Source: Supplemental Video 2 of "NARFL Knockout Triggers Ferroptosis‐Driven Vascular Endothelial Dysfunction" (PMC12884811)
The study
NARFL is a component of the cytosolic machinery that delivers iron-sulfur clusters to proteins. The authors remove it in zebrafish, mice and cultured human endothelial cells (HPMEC), and examine vessels, iron handling, oxidative stress and cell condition. The HPMEC knockout line was made with CRISPR/Cas9 delivered by lentivirus.

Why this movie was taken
Supplemental Videos 1 and 2 accompany the microscope observation of wild-type and NARFL-mutant HPMEC in culture. The file's caption gives only its number, so the genotype is not stated; it may be the mutant, with Video 1 as wild type, but this is unsure. It is a single transmitted-light view of a small group of cells, apparently without a fluorescent marker; the pale purple-grey tint is not a reporter. No drug treatment is mentioned for this movie. Frame interval, total duration and scale are not given, and no clock or scale bar is visible in the first and last frames.

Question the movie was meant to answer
How do the shape, texture and behaviour of these cells compare over time between wild-type and NARFL-mutant cultures?

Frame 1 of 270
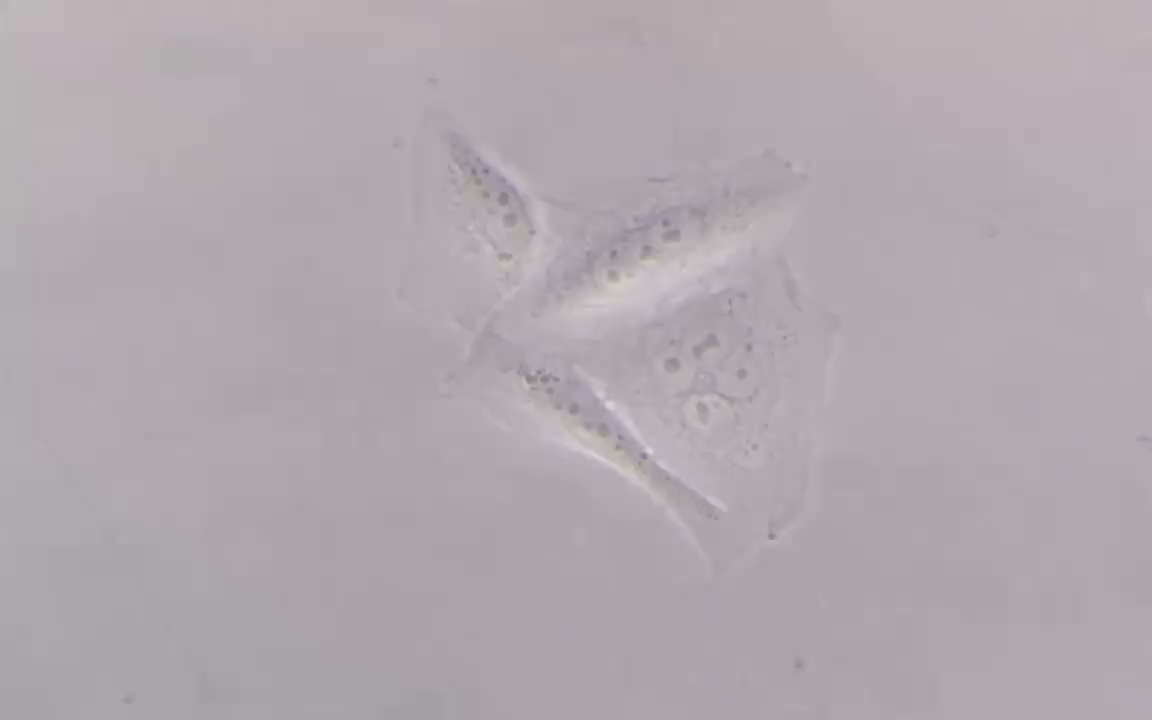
These are human pulmonary microvascular endothelial cells, which normally spread flat and join edge to edge, as in the lining of lung capillaries. Here about four form a small, isolated island with bare substrate around it, so they have free edges on which to crawl or retract. In cells generally, NARFL (also called CIAO3) helps pass iron-sulfur clusters to cytosolic and nuclear proteins, including enzymes of DNA replication and repair [PMC9243173] and the iron sensor IRP1. Without its cluster, IRP1 binds RNA and makes more iron available to the cell [PMC6884552]; excess reactive iron can then oxidise membrane lipids. The experiment asks whether losing NARFL changes the cells' form or survival, but this movie's genotype is not stated.

At the start the cells are attached, with no rounding, ballooning or fragmentation. Three have narrow, thick bodies, their bright phase-like halos marking height, but even these extend thin margins: the upper-left cell has a broad, faint lamella on its outer side. The fourth is spread into a thin sheet. The narrow bodies hold rows of dark round bodies, probably nucleoli together with lipid droplets or lysosomes. The flat cell has several dark bodies in paler rounded zones, which could be nucleoli in a lobed nucleus or several nuclei, or contents of vacuoles. That texture might suggest stress, but one frame cannot separate it from ordinary variation in sparse culture.

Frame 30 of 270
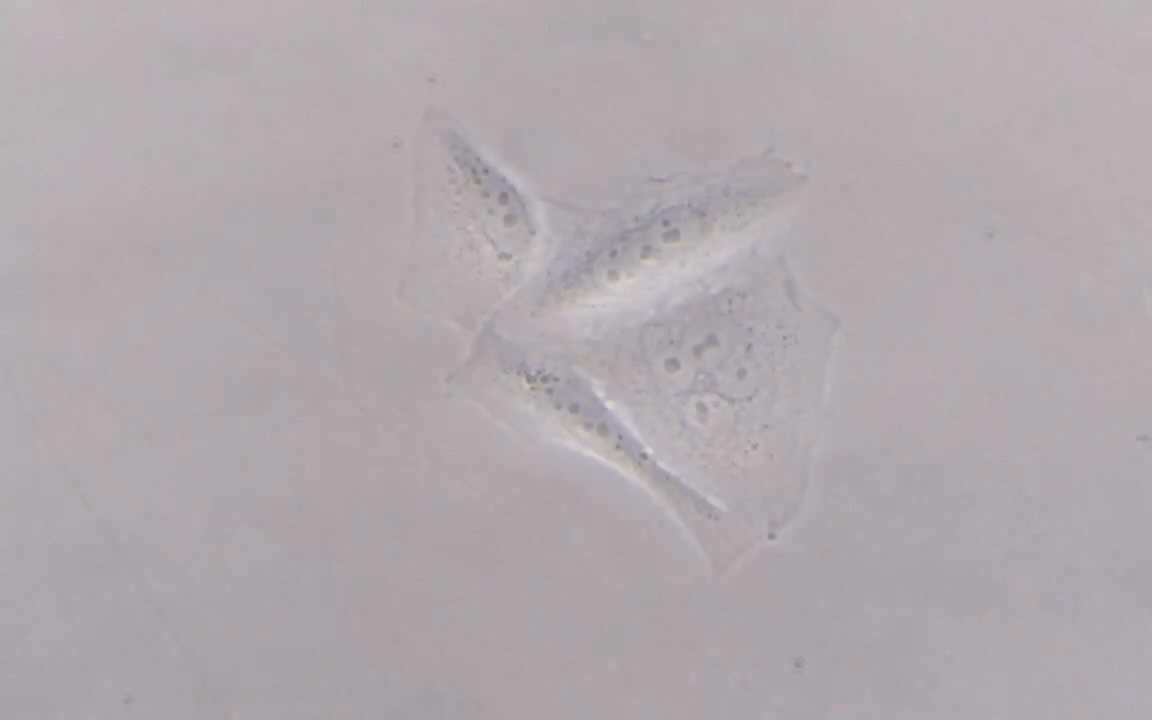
The cells hold their position and shape over this interval: no margin advances or retracts, no contact opens, and the thick bodies neither round up nor flatten. Even the small granules and the dark bodies in the flat cell keep their places. In living endothelium, organelles usually jiggle within seconds while edges crawl over minutes, so this is most likely one still image held on screen, and the stillness says nothing about motility or health. The granules look crisper only because the video compression eases, so they are not new vesicles.

The clearer view shows how the island is anchored. The upper-left cell's outer lamella and the flat cell's sheet have edges that run straight or gently concave between pointed corners, as expected when actomyosin tension pulls against adhesions there. Attachment therefore appears intact, whatever the genotype.

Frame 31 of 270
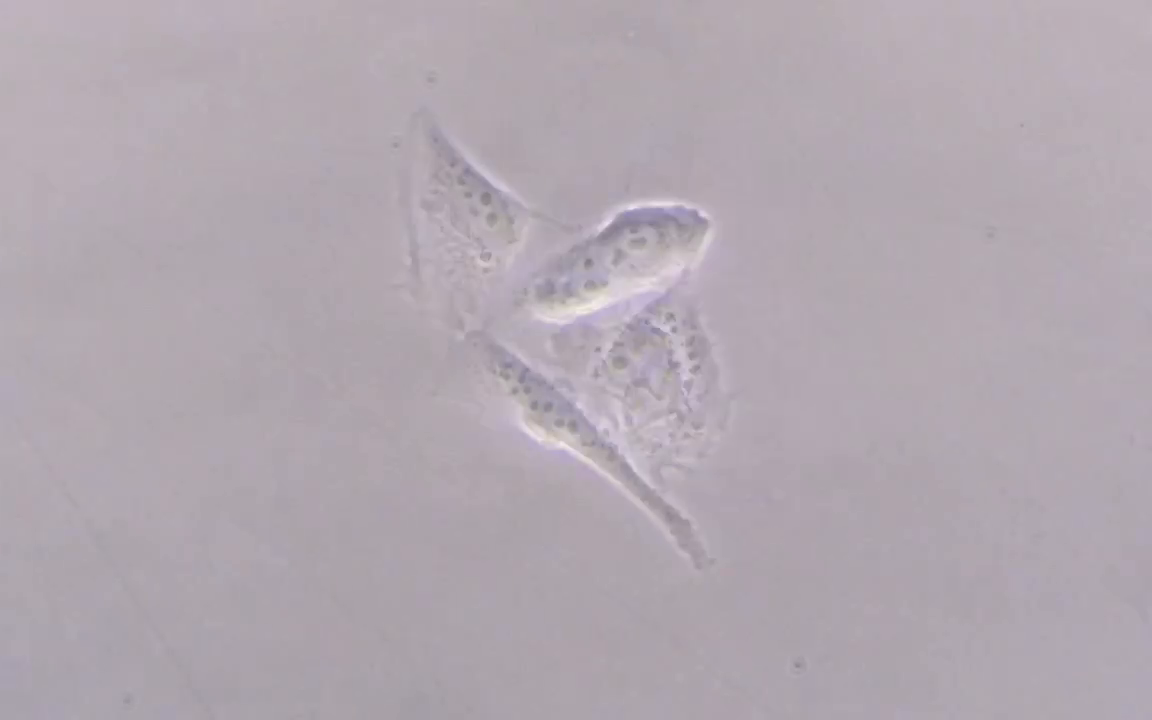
All four cells now contract, pulling in their thin margins while their thick bodies remain. The flat cell retracts most: its broad outer sheet and pointed corners are gone, its surface is wrinkled, and its granules and vacuole-like bodies crowd into an arc around the cell centre. The cell above it withdraws its long tip into a blunter, thicker body, and a fine strand still reaches from its neighbour. Its halo is brighter, though overall contrast also rises, so part of that may be optical. The lower cell loses its side lamella but keeps its tail near the old anchor point, and the upper-left cell gives up only a little of its sheet, so adhesion fails unevenly.

Actomyosin tension probably outpulled weakening adhesions. The retraction fell in an unseen gap of unknown length, so neither its speed nor its synchrony is known. A shared cause such as cooling, medium change or a dissociating agent is as plausible as stress from NARFL loss. No ballooning or fragmentation shows death.

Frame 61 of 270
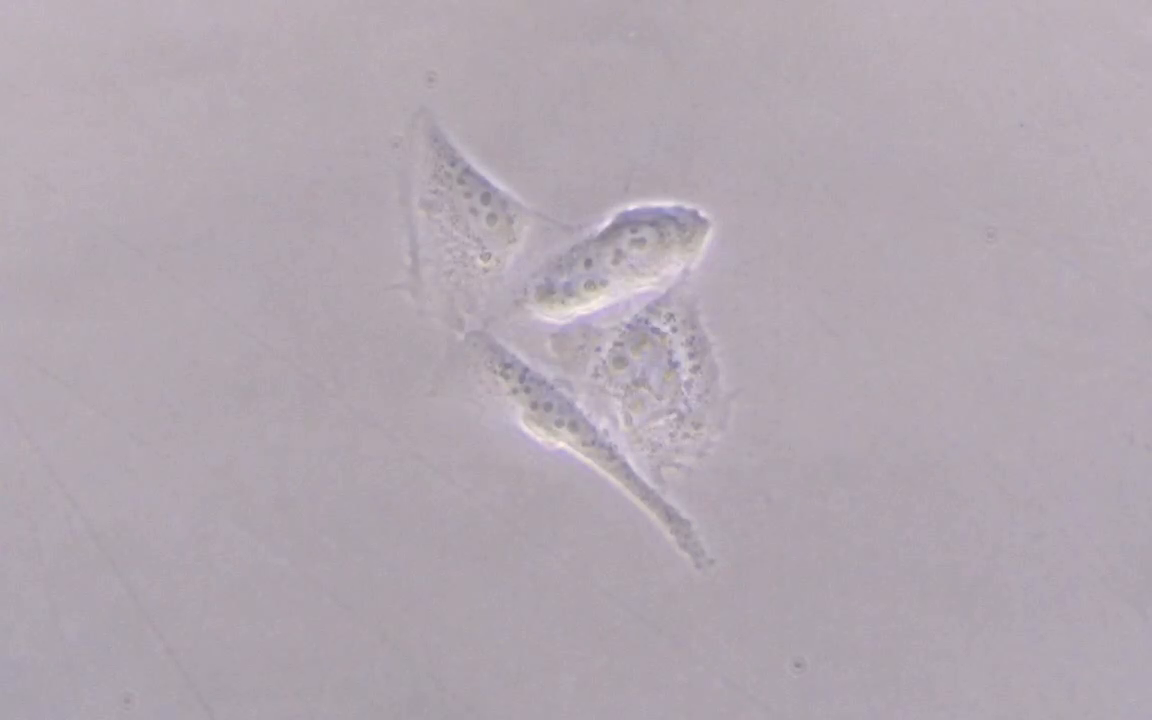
The cells show no further contraction or recovery: every margin, the strand between the two upper cells and individual dark bodies keep their places. This is most likely a second held image, since living endothelial cells would at least jostle their granules, so the stillness does not mean that the cells have settled or stopped moving.

The sharper detail, due to easing compression, does refine how the margins withdrew. Fine spikes fringe the flat cell's ragged lower edge and the outer side of the upper-left cell. They are probably retraction fibres, thin membrane tethers left where adhesions held as the cell body pulled back, which favours contraction against persisting anchors over wholesale detachment. The cells' outlines remain continuous, without ballooning.

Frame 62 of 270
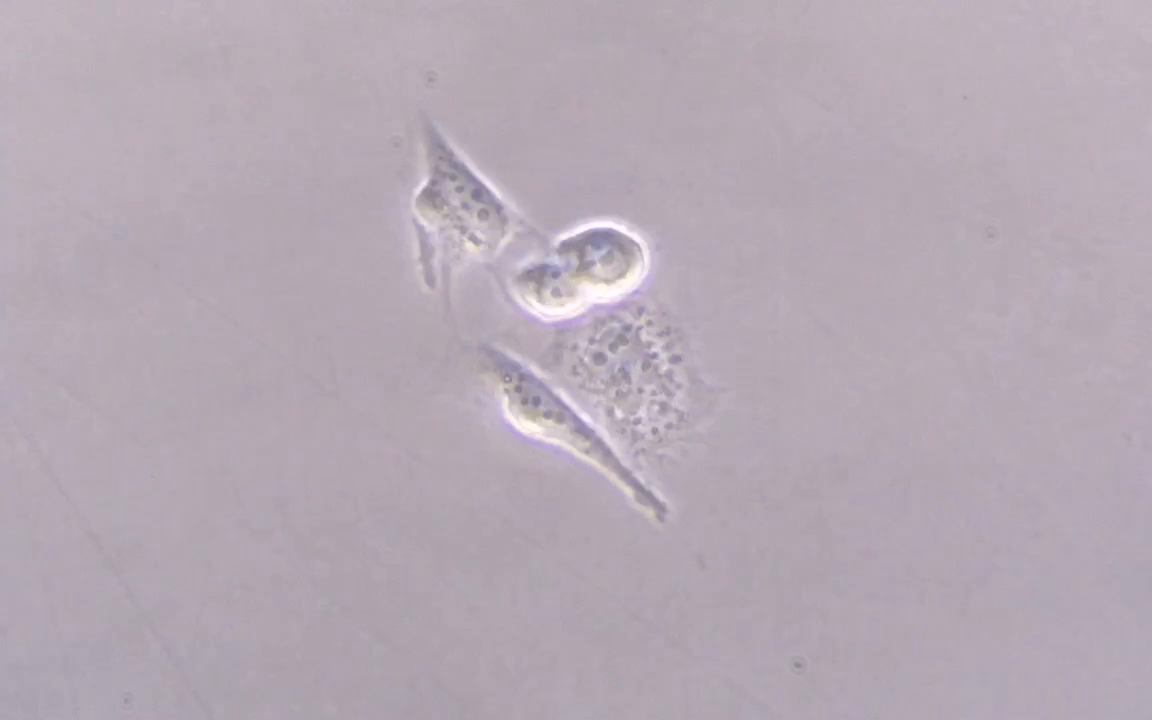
The cells have retracted further and now diverge in form, so the same loss of spreading is taking a different course in each. The middle upper cell has lost its angular far end and drawn up into two unequal, smooth lobes with an intense halo, so it is now tall and probably mostly off the substrate. A late division could give this shape, but no chromosomes are resolved. Dark round bodies like those in the spread cell persist; if they are nucleoli, which disassemble at mitosis in mammalian cells [PMC3347620], they argue against it. Contractile rounding or a large bleb is equally possible.

The flat cell stays low, without a halo. Its pale rounded zones fade and dark granules scatter across its whole area, but its largest round body and a paired one beside it remain, probably nucleoli, and retraction fibres still fringe it. It may have lost its membrane barrier and leaked cytoplasm, as in necrotic or ferroptotic death, but only a permeability dye could show that.

The upper-left cell pulls in its sheet, leaving thin strands and a narrow side process, and the lower cell's tail shortens, so these two still contract against residual anchors. Neither genotype nor iron-driven damage can be inferred from this.

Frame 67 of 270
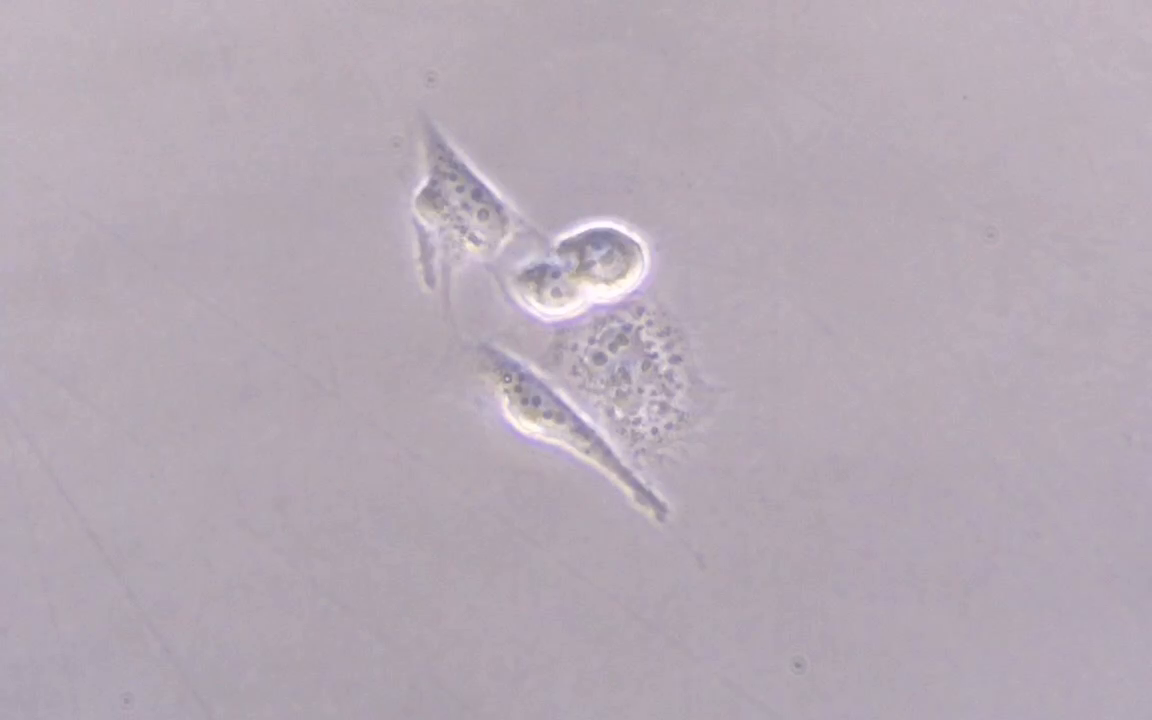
None of the four cells visibly changes here. The two-lobed cell keeps its waist and bright halo, the flat cell's granules stay in place, and the strands around the upper-left cell neither break nor shorten. This is probably a third held image, so the motionless granules cannot be taken as evidence that the flat cell is dead, and the unchanged waist does not show that a division has stalled.

The two-lobed cell does allow one refinement. Its smaller lobe contains dark round bodies and the larger one has a paler interior, so both hold structured cytoplasm. Fresh blebs in other cells are usually clear, because the membrane lifts off the cortex before organelles enter, so a simple new bleb now looks less likely than the earlier note implied. Late division, uneven contractile rounding or two cells pressed together remain possible, and only a later change in the waist or re-spreading could separate them.

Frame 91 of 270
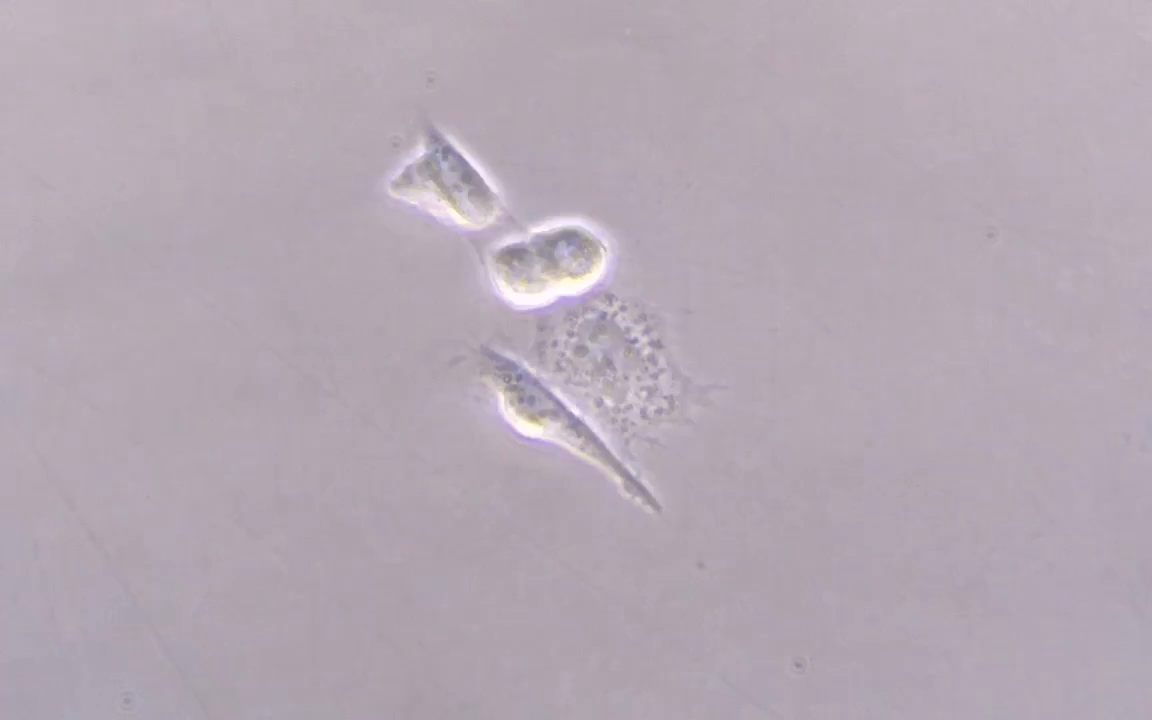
The upper cells keep pulling free of the substrate while holding on to each other. The upper-left cell has drawn in its narrow side process and thickened into a compact, brightly haloed wedge, and the strands that ran toward the lower cell are no longer visible, though compression could hide the thinnest. The two-lobed cell has shifted toward it along the strands that still join them, probably as contractile tension outpulls its weak remaining adhesions.

Its lobes are now more equal and its waist is shallower. An advancing cleavage furrow should deepen, so this favours uneven contractile rounding over division, although daughters pressing together or turning are not excluded.

The flat cell's granules have rearranged around a paler centre, and its outer side has drawn inward, leaving a longer spike. Residual contractility or a neighbour's pull could do this, so necrosis remains unproven. The lower cell changes least, with a slightly shorter, thinner tail. No cell re-spreads, but none fragments either.

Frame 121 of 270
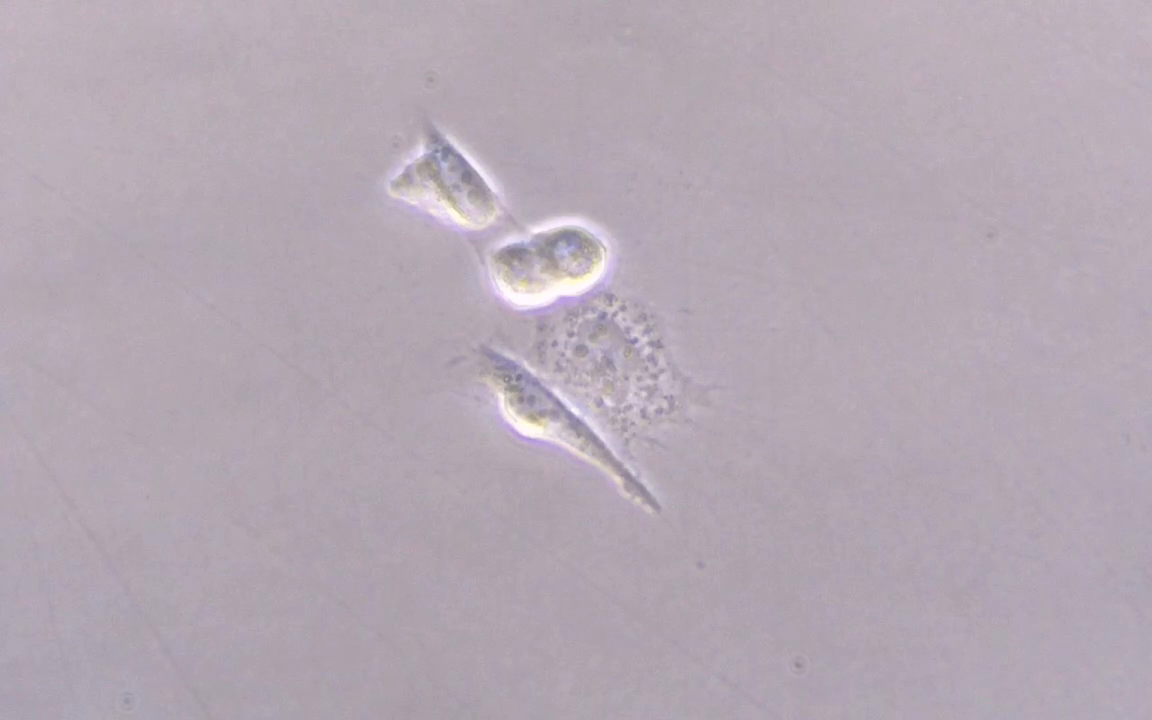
None of the four cells moves or changes shape here: the two-lobed cell's waist neither deepens nor relaxes, and the flat cell's individual granules stay in place. This is most likely another held image, so it adds no evidence on stalled division or on the flat cell's death.

The image sharpens as compression eases, and the finest strands still do not reappear between the upper-left and lower cells. That supports their having broken or been reeled in, while the two strands to the two-lobed cell persist. Faint spikes remain beyond the flat cell's outer margin and at the lower cell's blunt upper end, probably retraction fibres marking where adhesions outlasted the retreating cell body.

In the flat cell, the paler centre now looks like an oval zone holding a few larger round bodies, with the smaller granules outside it. This is probably a nucleus with nucleoli, though vacuoles remain possible. A visible nucleus in a flat, halo-free cell fits loss of cytoplasm, but also simple thinness.

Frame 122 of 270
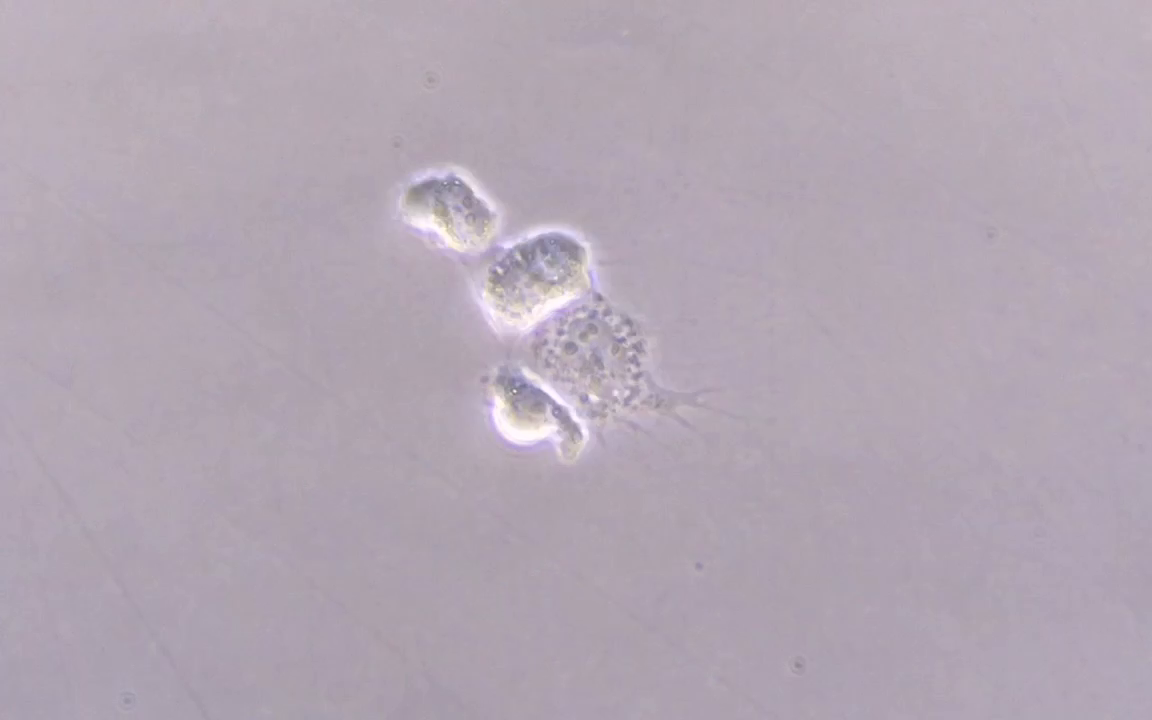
The three thick cells now collapse toward rounded bodies as they lose their long processes, though fine tethers may remain. The lower cell, until now the least changed, loses most of its tail, leaving a short, bent stub beside a smooth, brightly haloed bulge, either its rounding body or a large bleb. The upper-left cell draws in its pointed end, becoming a compact oval with a rough outline.

The two-lobed cell loses its waist and becomes one broad, coarsely granular body. Two daughters would be expected to stay separate, so this argues further against completed division, although a failed furrow could also regress. The rough texture could reflect cortical wrinkling, small blebs or vacuoles.

The flat cell shrinks, crowding its granules around the probable nucleus, and its outer spike is now a branched tether with several retraction fibres. Tension therefore still acts on it, but whether it generates that force or neighbours pull it is unclear. The island is progressively losing adhesion; rounding suggests injury or detachment, but death and genotype remain unproven.

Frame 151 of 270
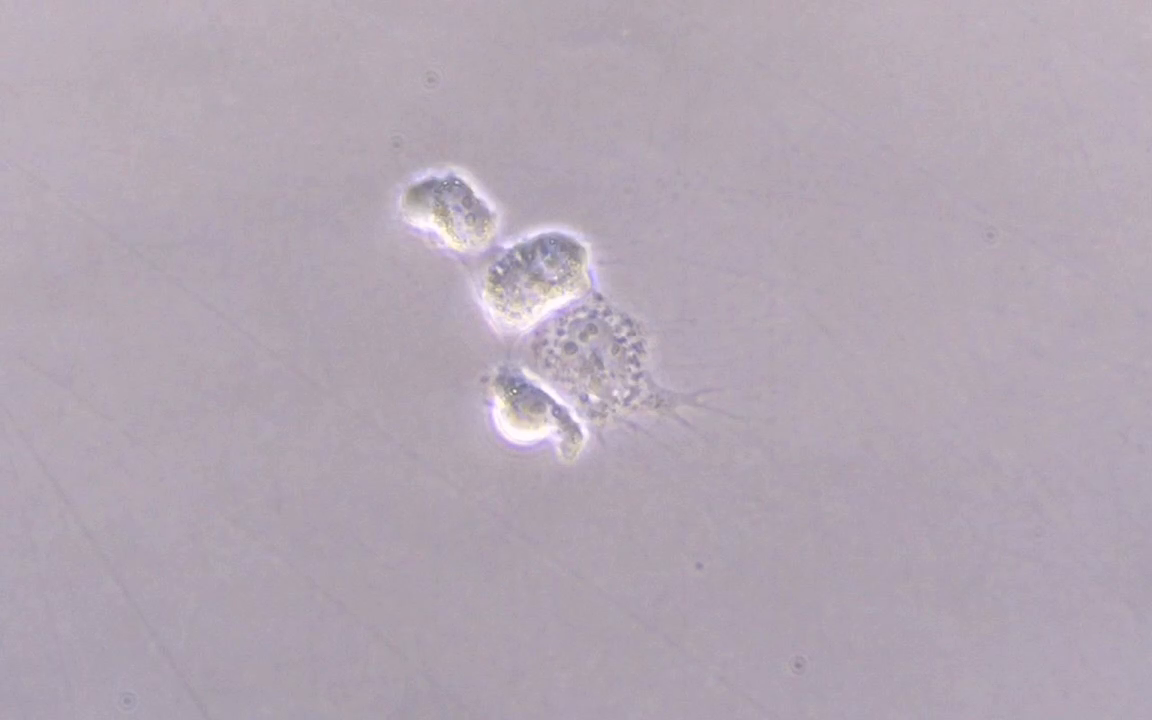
None of the four cells changes over this interval: the lower cell's bulge neither swells nor retracts, its bent stub stays in place, and the flat cell's granules and branched tether hold still. This is most likely a fifth held image, so the fixed bulge cannot be used to tell a dynamic bleb, which in other cells is drawn back in within 1-2 minutes [PMC4632591], from a rounding cell body or a terminal bleb.

As compression eases, fine spikes become clearer beyond the outer sides of the middle and flat cells, over substrate they once covered. They are probably retraction fibres, so the middle cell, at least, has rounded while still thinly tethered. That fits contraction against persisting adhesions better than clean detachment, though it identifies neither the trigger nor the genotype.

